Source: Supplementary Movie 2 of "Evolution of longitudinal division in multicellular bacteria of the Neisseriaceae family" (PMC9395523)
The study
The authors compare cell shape, growth and division among bacteria of the family Neisseriaceae, many of which live in the mouths of warm-blooded animals. They use genome comparison, electron microscopy, fluorescent labelling of new cell wall, time-lapse imaging and genetic changes in a rod-shaped species.

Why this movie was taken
It belongs to a set of four time-lapse movies of live growth, one each for Neisseria elongata, Alysiella filiformis, Simonsiella muelleri and Conchiformibius steedae. This one shows A. filiformis, an oral species that lives as filaments of several cells, growing in PY medium at 37°C under flow in a microfluidic plate. It is a single-panel phase contrast view (60x objective) with no fluorescent marker; the cells look dark. The paper does not say what the round object beside the filament is. The printed clock runs from 00:00 to 05:00, read here as hours:minutes, over 61 frames (about 5 min apart). A scale bar is drawn, but its length is not given in the available text.

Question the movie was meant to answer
How do the cells of A. filiformis grow and divide, and how does the arrangement of cells change over time?

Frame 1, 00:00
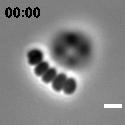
The subject is a short filament of *Alysiella filiformis*, a Gram-negative mouth bacterium whose cells stay joined after division. Five cell bodies are resolved, and at least four are oval with their long axes lying across the filament, so the cells sit side by side like a row of slats rather than end to end like a chain of rods. In typical rods, new wall lengthens the cell and a septum cuts across its long axis. In *Alysiella* and related oral species, other work describes septation along the long axis, with sisters remaining attached [PMC10102025]. If that holds here, each cell should widen along the filament, split parallel to its long sides and add a neighbour within the row.

The spacing already hints at this history: the second and third cells, and the fourth and fifth, sit close together with a deeper notch between the two pairs, probably marking recent sisters and an older division. The terminal cell at the other end is rounder and denser, with a shallow dent on the side facing away from the round object; it may be tilted, or have begun to constrict. The filament curves around that object, which is probably a fixed post of the chamber, since similar discs recur at wide spacings in the study's film of *Simonsiella*. One frame cannot show whether contact bends the filament. Growth, division and the fate of cell junctions remain to be seen.

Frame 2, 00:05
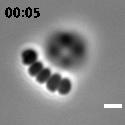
The filament is still in the same stage of its cycle: the same five cells stay joined side by side, with no new septum and no junction lost. Any wall growth is too small to resolve, as expected over five minutes: a bacterium doubling in about an hour, a rate assumed here only for illustration, would enlarge by roughly 6%. The cells are probably adding wall and mass, but this interval does not show it.

The filament and the round object shifted together with almost unchanged spacing and curvature. If the object is a fixed chamber post, this is drift of the view, not motility and not evidence that the object bends the chain.

One earlier inference needs softening: the outer notch between cells four and five is about as deep as that between three and four, so notch depth alone is a weak guide to division age. The poorly resolved boundary between four and five still fits recent sisters.

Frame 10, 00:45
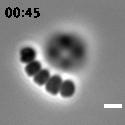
The cells are now visibly growing, mainly by widening along the filament. The path through the five cell centres has lengthened by roughly 15-20% in 40 minutes, gradually and without a jump, while the cells' long dimension across the filament has changed much less. This is the direction expected if new wall is inserted to broaden each cell before it splits parallel to its long sides, although phase contrast cannot locate wall synthesis.

No cell has been added. The junction between cells four and five has become clearer as their centres moved apart, so the suspected sisters are probably rounding up and finishing the wall between them while staying attached. Cells two and three have also spread apart.

The denser terminal cell has not measurably enlarged in outline and keeps its shallow outer dent unchanged; it may be growing very slowly, or tilted so that growth is hidden. If the filament's pace continued, doubling would take nearer three hours than the illustrative one hour used earlier, though the cells may still be adapting to the chamber.

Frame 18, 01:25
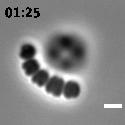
The cells have moved from widening to dividing. Cells two, three, four and five now carry a shallow cleft midway between their flanks, on the end facing away from the round object. These clefts emerge from about 01:00, first in cell four and last in cell five. Each would split its cell parallel to the side walls, adding a neighbour within the row. This supports longitudinal division.

Constriction starts unevenly: the inner ends show at most a faint shoulder in cell four. The septum is probably advancing from one pole, as in some other longitudinally dividing bacteria [PMC8760462], with FtsZ-guided wall synthesis pulling the envelope inward. Phase contrast could, however, miss a shallow inner cleft.

Widening has continued: the path through the five centres grew about another 15%, and cells four and five are now about as wide as they are long. The near-synchronous clefts suggest the cells share a recent history. The dense terminal cell's outer dent is no deeper than at the start, and the cell has not widened with the others. No division is complete, and all junctions hold.

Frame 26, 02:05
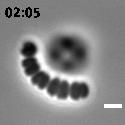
Cells four and five now constrict from both ends, so division is progressing from one-sided notching toward paired daughters. The delayed inner cleft becomes clear in cell four by about 01:40 and in cell five by about 01:50, well after their outer clefts. By 02:00 a paler line crosses cell four between its halves, probably a septum nearing completion, though phase contrast cannot show whether the cytoplasm is sealed. Cells two and three have deeper outer clefts but inner ends that are still nearly smooth, putting them at an earlier stage.

All four cells began on the same side, which supports septation led by one pole. An inherited cell polarity could explain this, and so could filament curvature favouring the convex side. Polarity is the more likely: in a nearly straight *A. filiformis* filament whose new wall was labelled in the same study, the young septa also all lie on one side.

The path through the original cell centres lengthened by roughly another 17%, and cells four and five are now wider along the filament than they are long, so widening continues during septation. The halves stay joined at their flanks, and the dense terminal cell keeps only its shallow outer dent.

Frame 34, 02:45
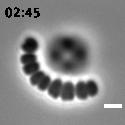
Longitudinal division is now producing separate-looking daughters that remain in the row. Cell four's halves are first to part, with a pale boundary between them running from inner to outer end. Each half is again narrow along the filament and long across it, the shape its parent had at the start. Cell two gains a similar boundary by about 02:30, and cell three's inner cleft becomes clear only near 02:45. This again supports septation led from the outer side. Cell five is deeply notched at both ends but still dark between its halves, so cell two seems to have overtaken it: an early inner cleft does not predict finishing order.

The path through the original cell centres grew another 15% or so, nearly doubling since the start, which fits the three-hour doubling estimate. Sisters stay attached, probably because the envelope is incompletely split: cells within filaments of this group appear to share an outer membrane [PMC10102025]. The dense terminal cell still has only its shallow outer dent and has not widened.

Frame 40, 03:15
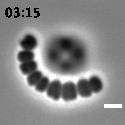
The filament is completing this round of longitudinal division and moving straight into the next round of widening. Cell three's halves are now parted by a pale boundary running end to end, and cell two's boundary has become more distinct. Cell five, despite its early clefts, remains the least resolved, with dark material still bridging its halves. Nine bodies are now distinguishable where five began, all joined in one row, so division adds members without releasing them.

The centres of all four sister pairs have moved apart by roughly 11-13%, lengthening the filament path by about 10%. Rounding of the new flanks probably contributes, but cell four's daughters are themselves clearly broader along the row, especially the one next to cell five. The other, beside cell three, already shows a shallow outer dent from about 03:05-03:15, so a second round of constriction may begin within about half an hour of the first one finishing.

The dense terminal cell keeps its shallow outer dent without widening, so it is either growing very slowly or hiding its growth by tilt.

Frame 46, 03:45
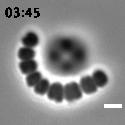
The filament is entering a second round of division while all nine bodies stay joined. Cell four's daughters, the first pair to separate, are ahead: both have widened until they match or exceed their own length. In the one beside cell three the outer-end cleft near its midline deepens, while its inner end stays smooth, repeating the outer-first start of its parent. Its sister differs: a shallow outer indentation is joined by an inner-end shoulder of similar depth from about 03:30-03:35, so neither end clearly leads. Outer-first initiation is therefore a tendency rather than a rule, even between sisters.

The path through the nine centres grew roughly 12%, close to the earlier pace. The filament lengthens around the round object at nearly constant radius instead of straightening, and its two ends are hardly farther apart than before. Cell four's daughters taper toward the inner side, so outer-biased wall growth could maintain the bend, but contact or adhesion could too. Cell five's daughters are more deeply notched, with only a weak boundary between them; the dense terminal cell remains undivided.

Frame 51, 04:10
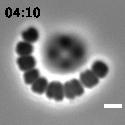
The second round of longitudinal division is now well under way in cell four's daughters. The one beside cell three has a deeper outer cleft and only a faint dimple at its inner end. In its sister, the shallow outer indentation and the inner shoulder sharpen almost together into opposing notches by about 04:00-04:05. The later starter therefore shows the clearer two-ended constriction, without the long delay between ends seen in the first round. The outer lead is apparently variable, perhaps because the septal machinery assembles around the cell but constricts unevenly.

The other daughters are mostly still widening. Cell five's inner daughter is now about as broad as it is long, with at most a faint dent at its inner end. The path through all nine centres grew about 8%, and no junction opened.

The dense terminal cell looks heart-shaped, but its outer dent has been there from the start and has barely deepened, and its outline has not enlarged in four hours while its neighbours nearly tripled the length they occupy. It is probably stalled or extremely slow, although tilt could hide some growth.

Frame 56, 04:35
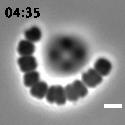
The second division round is spreading along the filament, though no new daughter is clearly separate. Both daughters of cell four now constrict from both ends. The one beside cell three has turned its faint inner dimple into a real notch, and its sister's opposing notches have deepened, but dark material still bridges their halves. Their septa are probably still closing. Cell five's inner daughter gains an inner-end indentation from about 04:15, distinct by 04:25-04:30, while its outer end is at most angular. If it lasts, this breaks the outer-first pattern and argues against a fixed polarity rule.

The daughters of cells two and three mainly keep widening, probably a stage behind, although cell two's daughter beside cell three shows a first faint outer dent. The terminal cell stays heart-shaped and no wider. The path through the nine centres grew about 9%, yet the filament's ends moved no farther apart. The chain instead bows slightly away from the round object near cell three's daughters, so close contact along the whole filament is probably not what maintains the bend. Every junction holds.

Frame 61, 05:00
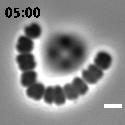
The second round is nearing its first split and reaching more of the row. The daughter of cell four beside cell three now shows a faint pale line from inner to outer end, emerging from about 04:50, so its septum is probably closing. The line is only as distinct as the one that crossed cell four at about 01:50-02:00, roughly half as strong as when cell four's halves looked separate. Nine bodies are clearly distinct and a tenth is emerging, all still joined. Parent and daughter thus reach the same stage about three hours apart, matching the growth-based doubling estimate.

The sister, with deeper notches at both ends, still has dark material bridging its halves, so septum closure again does not follow notch timing. Cell five's inner daughter has deepened its inner notch and only from about 04:45-04:50 gains a shallow outer one, so constriction need not begin on the outer side. Both daughters of cell two now carry shallow outer dents, returning to the usual pattern. The terminal cell remains heart-shaped and undivided.

The path through the original nine centres grew about 8%, yet the ends stayed equally far apart and the chain bowed farther from the object. With every junction holding, widening and longitudinal division expand the row, probably by pushing slack into its middle while the ends are held or dragged.

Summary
*Alysiella filiformis* grows as a row of cells joined by their flanks. Each cell widens along the filament, then splits parallel to its long sides, so both daughters stay in line. Five cells widened with no new cleft until about 01:00. By 01:25 four of them had a midline cleft on the side away from the round object, and opposing inner clefts followed between about 01:40 and 02:45. Cell four's halves looked separate by 02:45 and nine bodies were distinguishable by 03:15. Daughters widened again. Cell four's began a second round from about 03:05–03:35, and by 05:00 one was crossed by a faint boundary as distinct as its parent's had been three hours earlier, with a tenth body emerging. The dense terminal cell had a shallow outer dent from the start and neither widened nor divided. The path between the end-cell centres roughly tripled, suggesting a length doubling of about 3–3.5 hours. No junction opened. FtsZ-guided septal wall synthesis probably drives constriction, as in most bacteria, with incomplete splitting of the envelope, perhaps a shared outer membrane [PMC10102025], holding sisters together. Neither is visible here.

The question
*A. filiformis* cells widen along the filament and divide longitudinally, inserting each daughter beside its sister. The row lengthens as one unbranched, unbroken, increasingly curled chain. The frames from 00:00 to 01:25 show widening and the first clefts. By 02:45 cell four has become two narrow neighbours, and by 04:10 their widening and renewed clefting show the cycle repeating. The 05:00 frame shows the first second-round septum apparently closing and new clefts in both of cell two's daughters. The movie answers division direction and cell arrangement clearly, for one filament. It answers the mechanism only partly: phase contrast shows outlines, not wall insertion, septum closure or the material joining sisters, and five hours is too short to show how filaments eventually break.

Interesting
First, all four first-round constrictions began on the outer, convex side, but in the second round one daughter of cell four notched at both ends almost together and cell five's inner daughter began from the inner side. This suggests a bias rather than a fixed rule. Polarity is a likelier source than curvature, because young septa also lie all on one side in a nearly straight labelled filament from the same study. Confidence is high for the first round and moderate for its meaning. Labelled FtsZ and wall-label pulses in straight and deliberately bent filaments could separate the causes.

Second, cell four's lineage led both rounds, while the dense end cell showed no measurable growth in five hours. Density and end position alone do not explain this, since the cell at the other end also darkened yet kept widening. The stalled cell may be old, damaged or tilted. Confidence is high for the lack of visible growth and low for the cause. Lineage tracking in many filaments with 3D membrane imaging would test this.

Third, the row's total turn rose from roughly 35° to 165° as it grew. Its ends stopped moving apart from about 03:15, and late on its middle bowed away from the object, probably a fixed chamber post. Unequal wall growth could spread curvature to descendants, or held ends could buckle the row. Confidence is low. Filaments without nearby objects or flow, and laser cutting of junctions, would distinguish these.

